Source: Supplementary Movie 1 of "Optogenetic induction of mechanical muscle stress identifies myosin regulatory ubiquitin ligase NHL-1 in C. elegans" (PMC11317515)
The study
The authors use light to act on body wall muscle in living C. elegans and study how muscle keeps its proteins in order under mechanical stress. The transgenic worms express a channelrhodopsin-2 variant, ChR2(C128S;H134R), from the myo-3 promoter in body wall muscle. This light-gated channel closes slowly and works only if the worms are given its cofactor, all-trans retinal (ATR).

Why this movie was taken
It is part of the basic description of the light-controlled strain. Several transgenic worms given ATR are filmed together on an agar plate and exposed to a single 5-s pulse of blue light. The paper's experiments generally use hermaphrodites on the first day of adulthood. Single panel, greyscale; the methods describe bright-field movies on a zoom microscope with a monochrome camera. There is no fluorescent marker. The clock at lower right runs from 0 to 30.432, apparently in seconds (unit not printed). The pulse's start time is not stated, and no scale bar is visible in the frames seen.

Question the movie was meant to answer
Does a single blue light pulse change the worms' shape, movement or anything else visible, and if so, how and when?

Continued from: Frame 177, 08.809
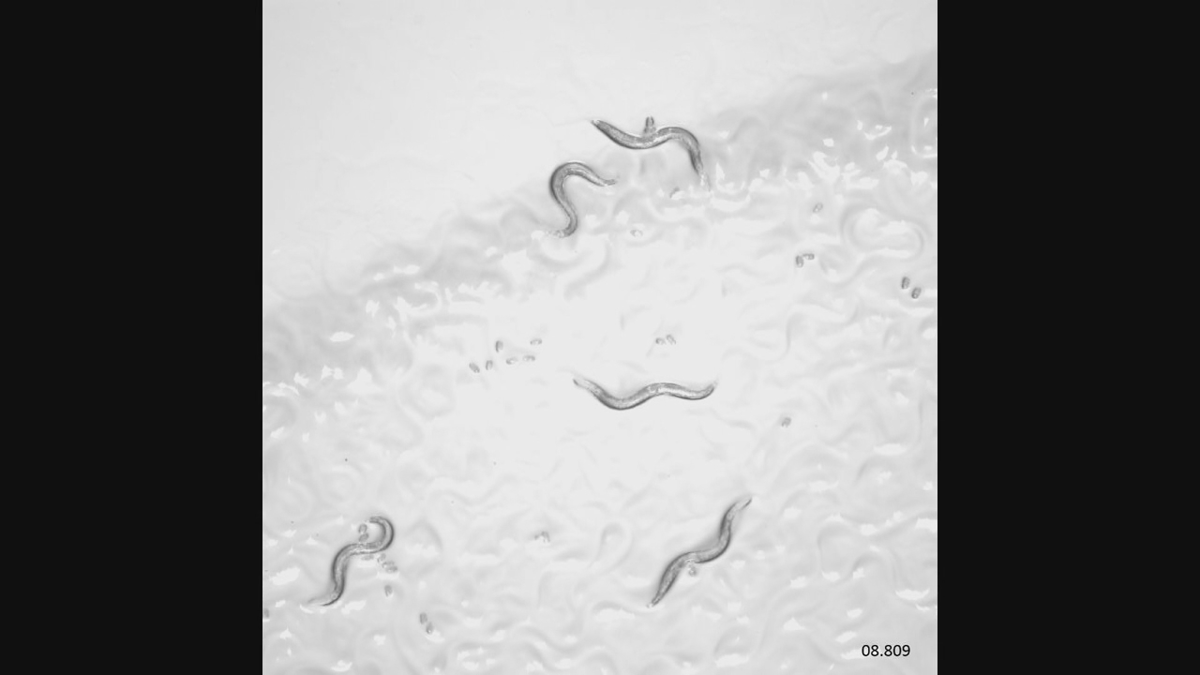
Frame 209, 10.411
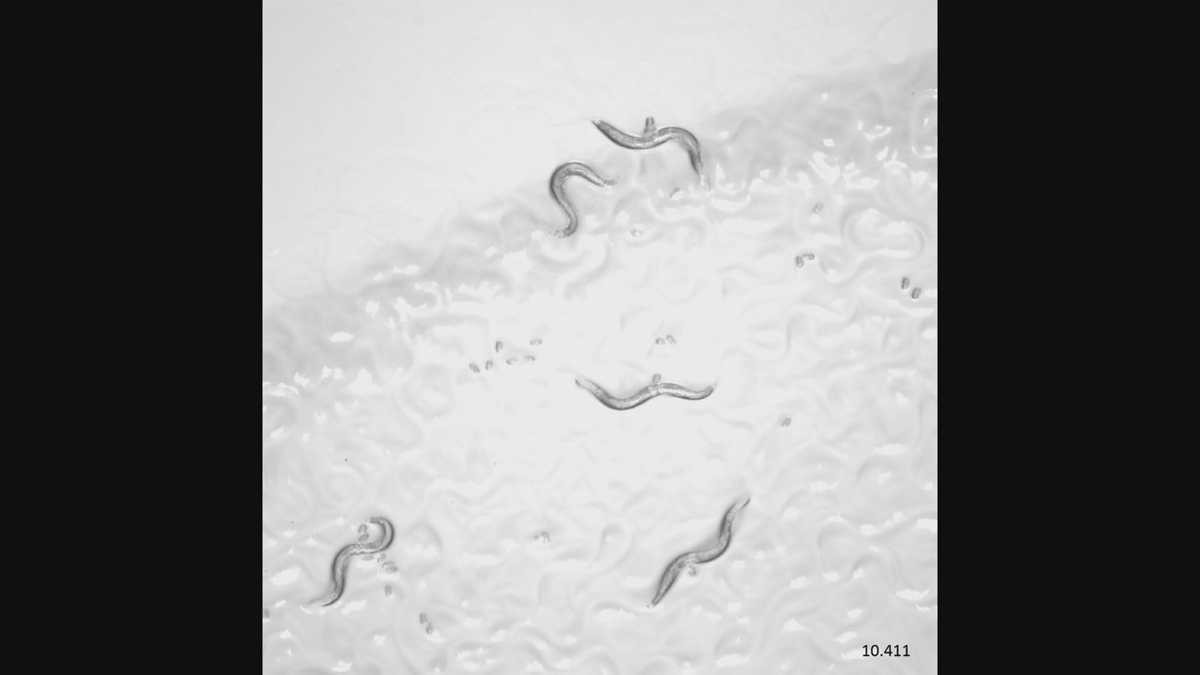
The sustained contraction now drives an egg out of the central worm, which had released none before. The egg appears at mid-body, where the vulva lies, between 8.8 and 9.0 s, about 3 s after the light came on, and stays against the body through 10.4 s. Four of the five animals have now laid, and this one is identified as a hermaphrodite too. The earlier suggestion that it held few ready eggs or responded weakly needs softening: it had at least one egg and was simply slower. Its uterine contents may have resisted longer, or its vulva opened later. The sudden exit after a steady hold suggests a threshold, with pressure or vulval opening finally overcoming resistance.

The central worm's thin tip draws in very slightly more, while no animal crawls or visibly relaxes and the main bends remain. Eggs stay beside the vulvas partly because the parents do not move away. The field is still bright, so this hold does not yet test the channel's slow closing.

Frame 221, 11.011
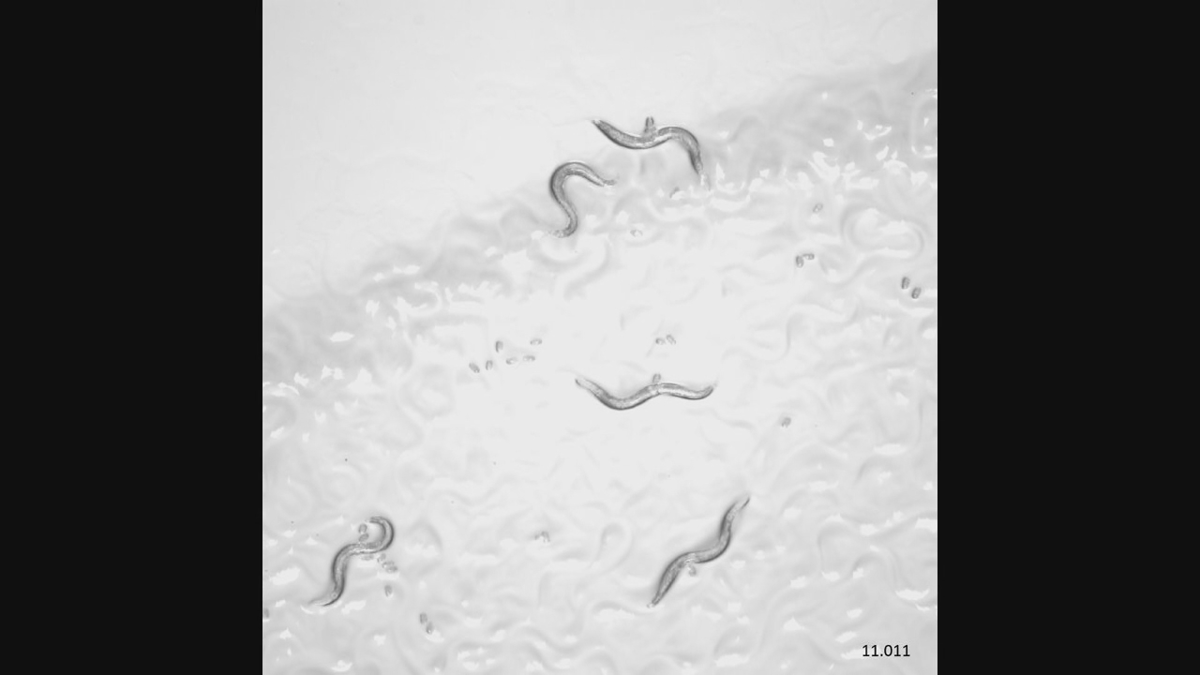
The body wall muscle holds its contraction for another 0.6 s with no visible change: all five worms keep their shortened length and main bends, and none crawls or probes. Tension and internal pressure have probably reached a balance with the stretched cuticle, and ChR2 current is keeping the muscle depolarised enough to block the alternating relaxation that bending needs. Contraction has now lasted almost 5 s without obvious fatigue.

No further egg appears, and those already released stay beside the vulvas. Expulsion therefore seems to come in bursts rather than continuously under sustained contraction, perhaps because the eggs nearest the vulva have gone or the remaining ones meet more resistance. The coiled worm still shows no egg.

If the brightening near 6.0 s marked pulse onset, the light should end about now, but the field has not clearly dimmed. The channel's slow closing is still untested; persistent shortening after dimming would support it.

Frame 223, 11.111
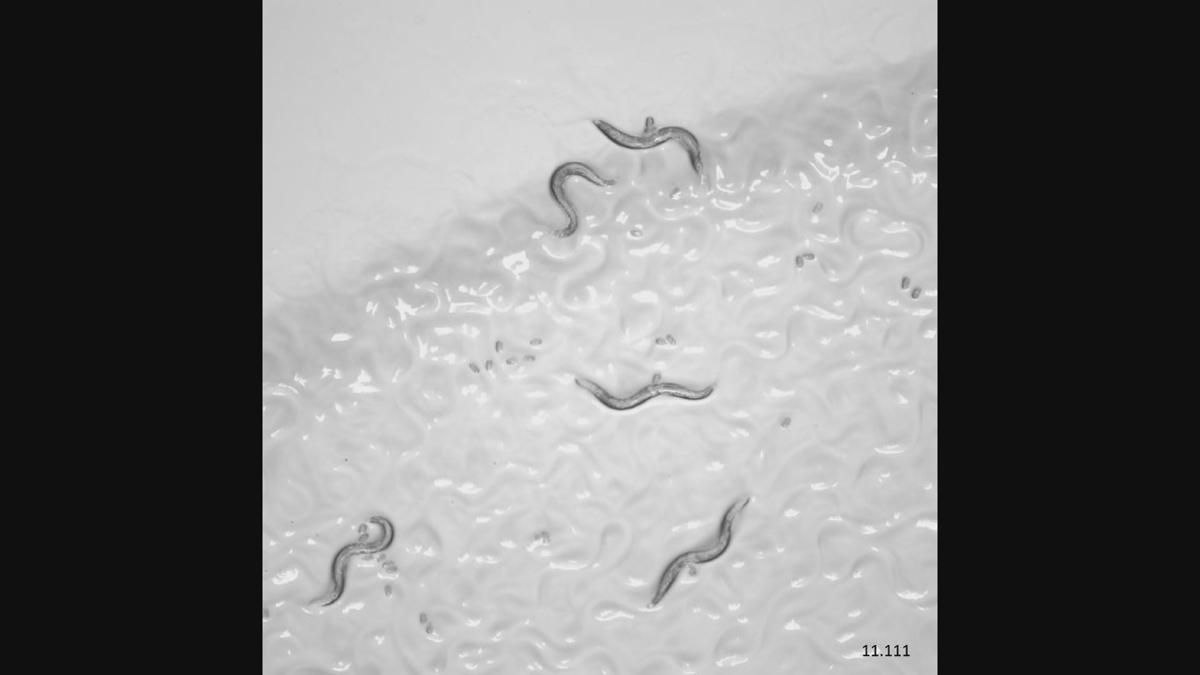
The blue pulse is now ending, and from here any contraction must outlast the light. Between 11.011 and 11.111 the field dims most of the way to its earlier level, but glare remains on the lawn, so this frame was probably lit for only part of its exposure. The end comes about 5.1 s after the brightening, which matches the stated 5-s pulse and firmly supports the earlier placement of its start near 6.0 s.

The body wall muscle does not respond visibly: all five worms keep their shortened length, bends and tip positions, and the eggs stay beside the vulvas. In other work, worm muscle carrying ChR2(H134R) relaxes with a time constant of about 1 s after a light pulse, whereas muscle carrying this C128S;H134R variant takes about 14 minutes (PMC5794093). Persistent current through open channels is therefore probably still depolarising the muscle. However, less than 0.1 s of darkness is too short to show this, because calcium clearance and elastic recoil of the cuticle would delay lengthening even if the channels had shut. Shortening that lasts for seconds would favour slow closing; prompt lengthening and renewed bending would argue against it.

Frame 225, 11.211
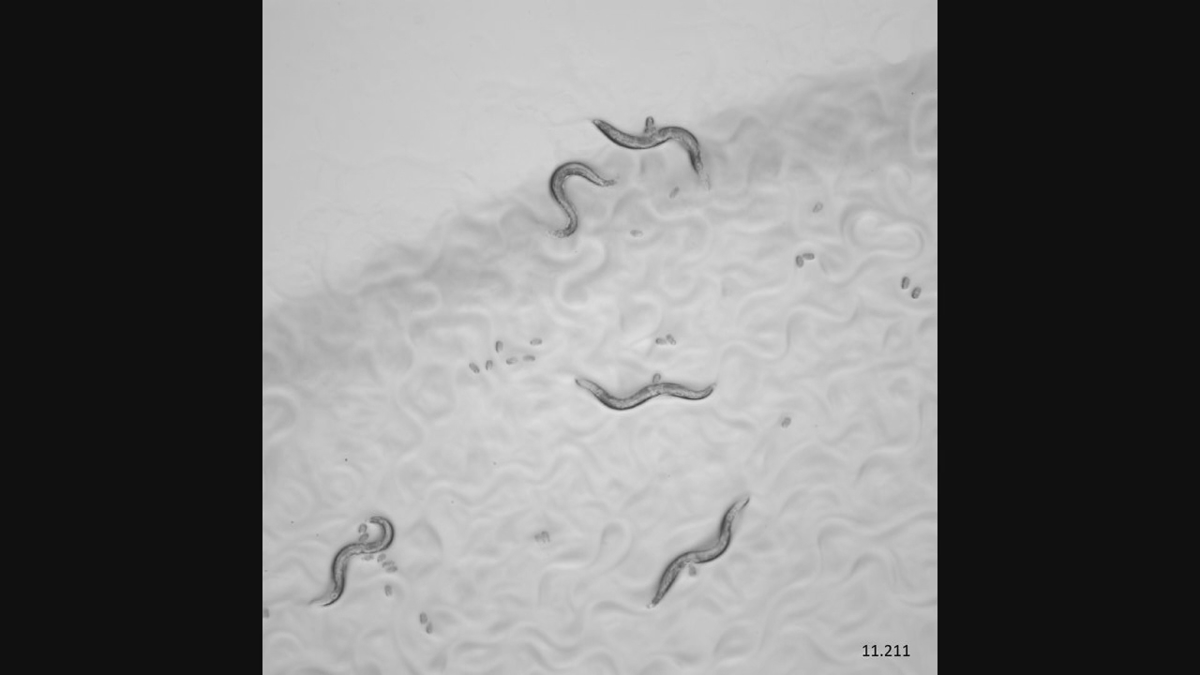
The body wall muscle stays contracted as the blue light finally goes off: all five worms keep their shortened length, bends and tip positions, and no new egg appears. The last lawn glare is gone, so the pulse lasted about 5.1 s and the truly dark period begins around here.

The lighting now matches that before the pulse, so the shape change can be compared directly. Along its midline every worm, the coiled one included, is about a fifth shorter than at 5.906, and its mid-body is roughly 6 to 11% thicker. That is how a hydrostatic body should respond: when the longitudinal muscle shortens, a nearly constant volume pushes outward against the cuticle.

At most 0.1 s of darkness has passed. Slowly closing ChR2 channels are probably still passing current into the muscle, but calcium still bound in the sarcomeres would hold the same posture for this long even with the channels shut. The absence of an immediate rebound fits either reading. The useful test is whether the worms stay short and still over the coming seconds.

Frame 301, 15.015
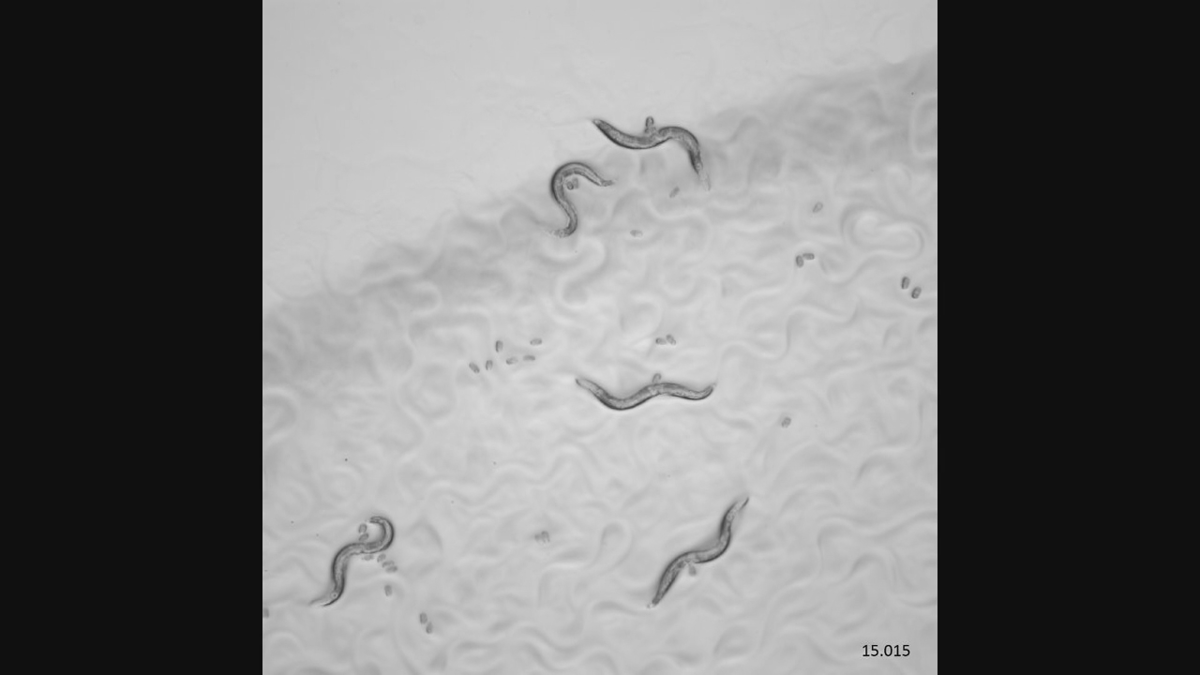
The body wall muscle stays contracted through 3.8 s of darkness. All five worms keep their shortened length and main bends, with no crawling, probing or clear lengthening. In other work, worms carrying the faster ChR2(H134R) regain their length about 1 s after the light goes off (PMC3080377), so calcium clearance and elastic recoil need far less time than this. The hold now favours ChR2(C128S;H134R) channels that remain open and keep the muscle depolarised, as the slow-closing variant was expected to do.

The contracted state still does work, because the coiled worm now lays. An egg emerges at mid-body on the inside of its bend between 13.5 and 13.6 s, about 2.4 s after the light ended, and a second joins it near 14.5 s. All five animals have therefore laid and are hermaphrodites, and this worm did hold ready eggs. Sustained pressure, or vulval muscle activated by ChR2, probably overcame resistance late. A spontaneous event is possible in one animal, but less likely as the fifth of five.

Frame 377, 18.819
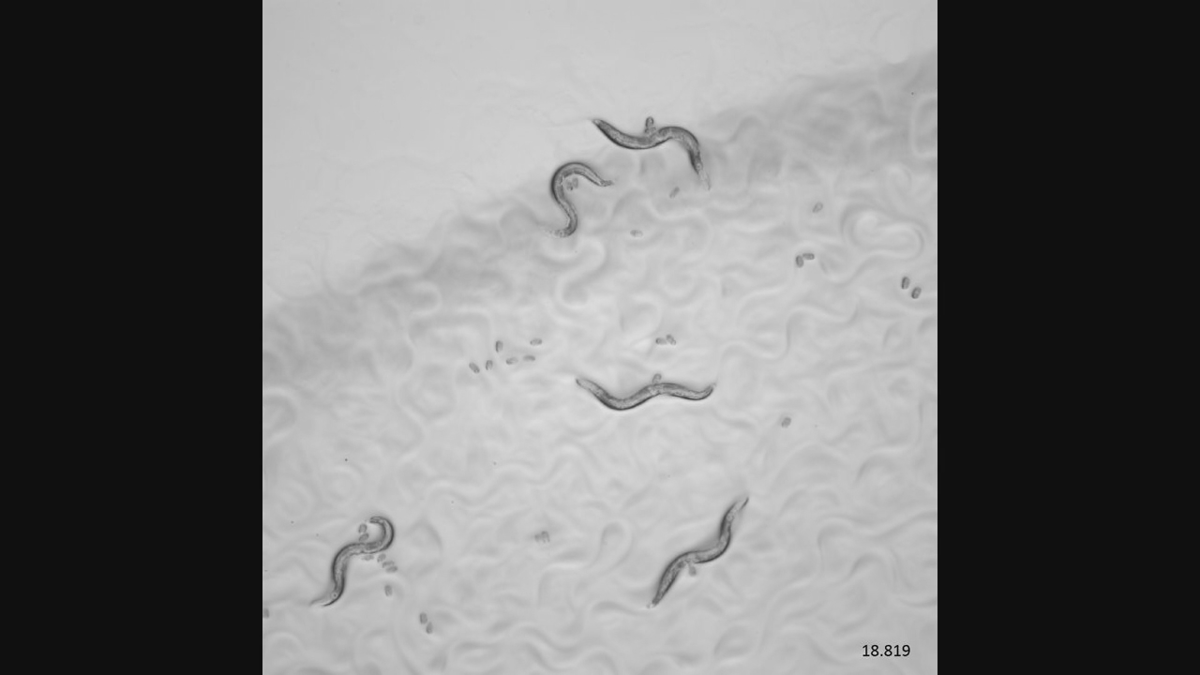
The body wall muscle stays contracted through another 3.8 s without visible change: all five worms keep their shortened length, bends and tip positions. Darkness has now lasted about 7.6 s, longer than the pulse itself, so a brief stimulus is producing a hold that outlasts it. This strengthens the case for ChR2 channels that remain open and keep the muscle depolarised, although no membrane current or calcium is measured. The viewing light might also help sustain activation, since C128S channels are very light-sensitive in other work. However, the same worms moved freely under it before the pulse, so it does not trigger contraction by itself.

No new egg clearly emerges, and those laid stay beside the vulvas. The uterus and vulva have probably reached a new balance with the raised pressure after the easily expelled eggs left. Even the thin tips do not probe, so the locomotor circuit has not visibly regained control.

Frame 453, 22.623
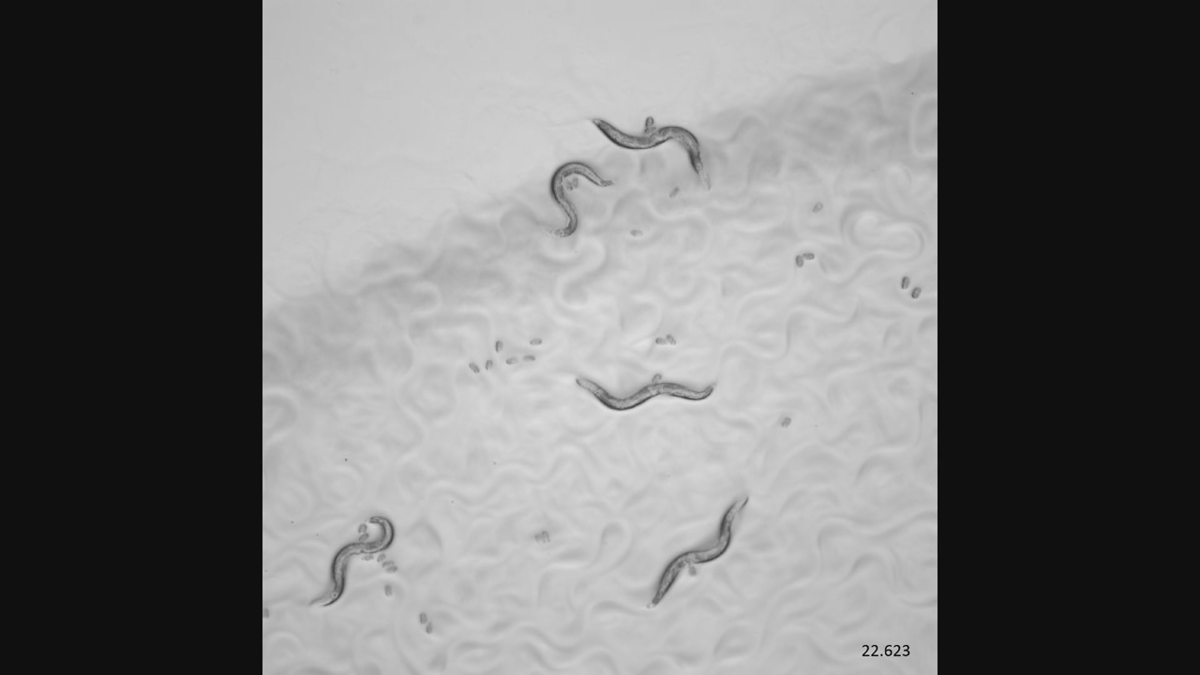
The body wall muscle holds its contraction unchanged for another 3.8 s: all five worms keep their shortened length, bends and tip positions, and none relaxes even briefly. Darkness has now lasted about 11.4 s, more than twice the pulse. No worm lengthens even gradually, so activation has probably not yet fallen below the level needed to hold this posture. Current through still-open ChR2 channels remains the likeliest cause, and it could decline somewhat without visible effect if it still keeps the muscle depolarised.

Lasting failure to relax, through calcium overload or muscle damage, would look the same. Renewed lengthening and bending would show that the state is reversible; the movie has not shown this yet.

No further egg clearly emerges, so the late laying by the coiled worm has not continued. Steady contraction alone no longer seems enough to expel more eggs.

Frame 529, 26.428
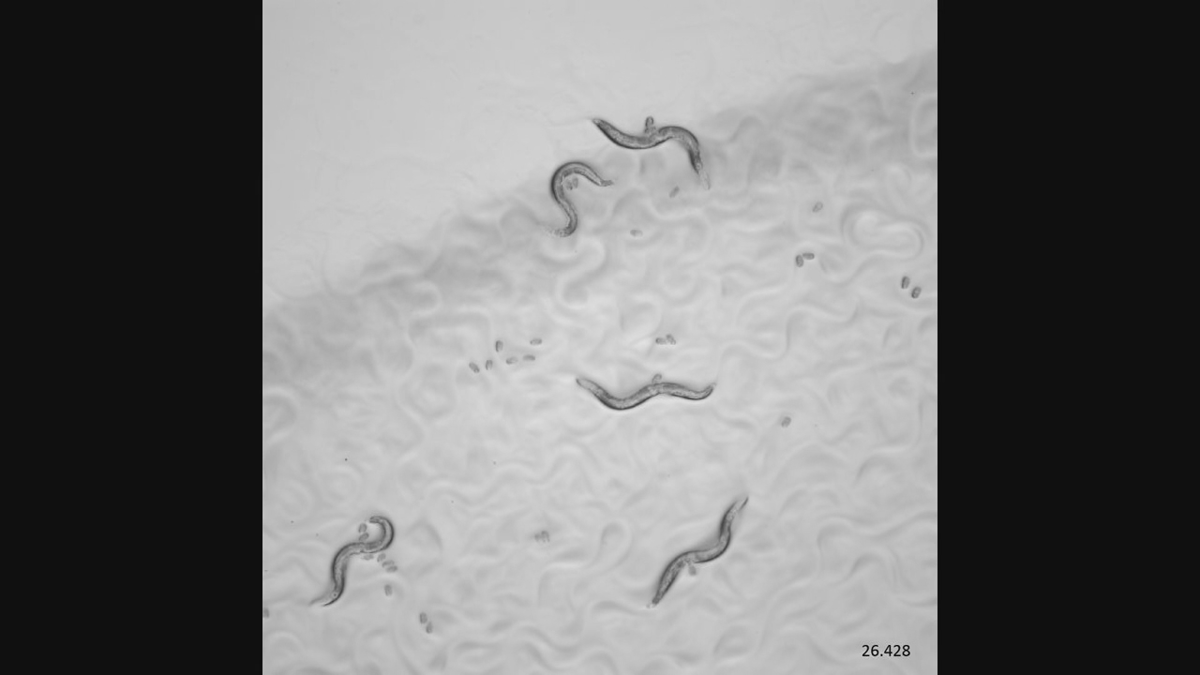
The body wall muscle stays contracted, and nothing visible changes over another 3.8 s: all five worms keep their shortened length, bends and tip positions, and no new egg clearly emerges. Darkness has now lasted about 15.2 s, three times the pulse. Before the light, most of these animals shifted or probed within a second or two, so shared stillness for this long is unlikely to be ordinary dwelling on food.

ChR2 channels that remain open are still the likeliest cause. They should close one by one, so the total current probably falls gradually, but length need not follow while enough current remains to keep the muscle depolarised. Motor neurons may still be signalling, since myo-3 drives ChR2 in muscle rather than in neurons, but their alternating commands would have little effect on muscle already held active on both sides. Reversibility remains untested, with about 4 s of the movie left.

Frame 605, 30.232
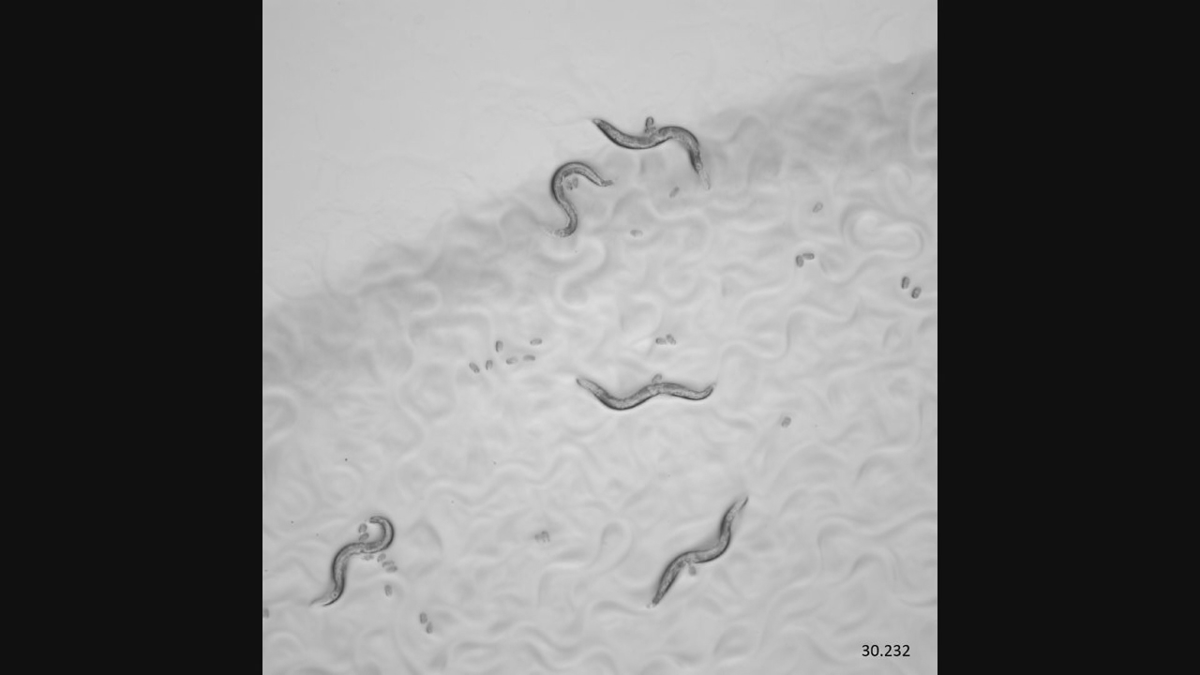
The body wall muscle is still contracted as the movie ends: over the last 3.8 s all five worms keep their shortened length, bends and tip positions, and no new egg clearly emerges. Darkness has now lasted about 19 s, nearly four times the pulse, without even gradual lengthening. ChR2(C128S;H134R) channels that stay open remain the likeliest cause, with enough current left to hold the muscle depolarised. In other work, muscle carrying this variant relaxes with a time constant of about 14 minutes (PMC5794093), so little lengthening would be expected in 19 s.

Taken together, one pulse replaced bending and crawling with shared shortening within about 0.2 to 0.6 s of light onset. Eggs then left all five worms, from about 1.1 s after onset to about 3.4 s after the light ended. The muscle never visibly relaxed, so the movie gives only a minimum duration for the contraction. It cannot show whether the worms recover, and without ATR-free animals it cannot by itself prove that ChR2 is required.

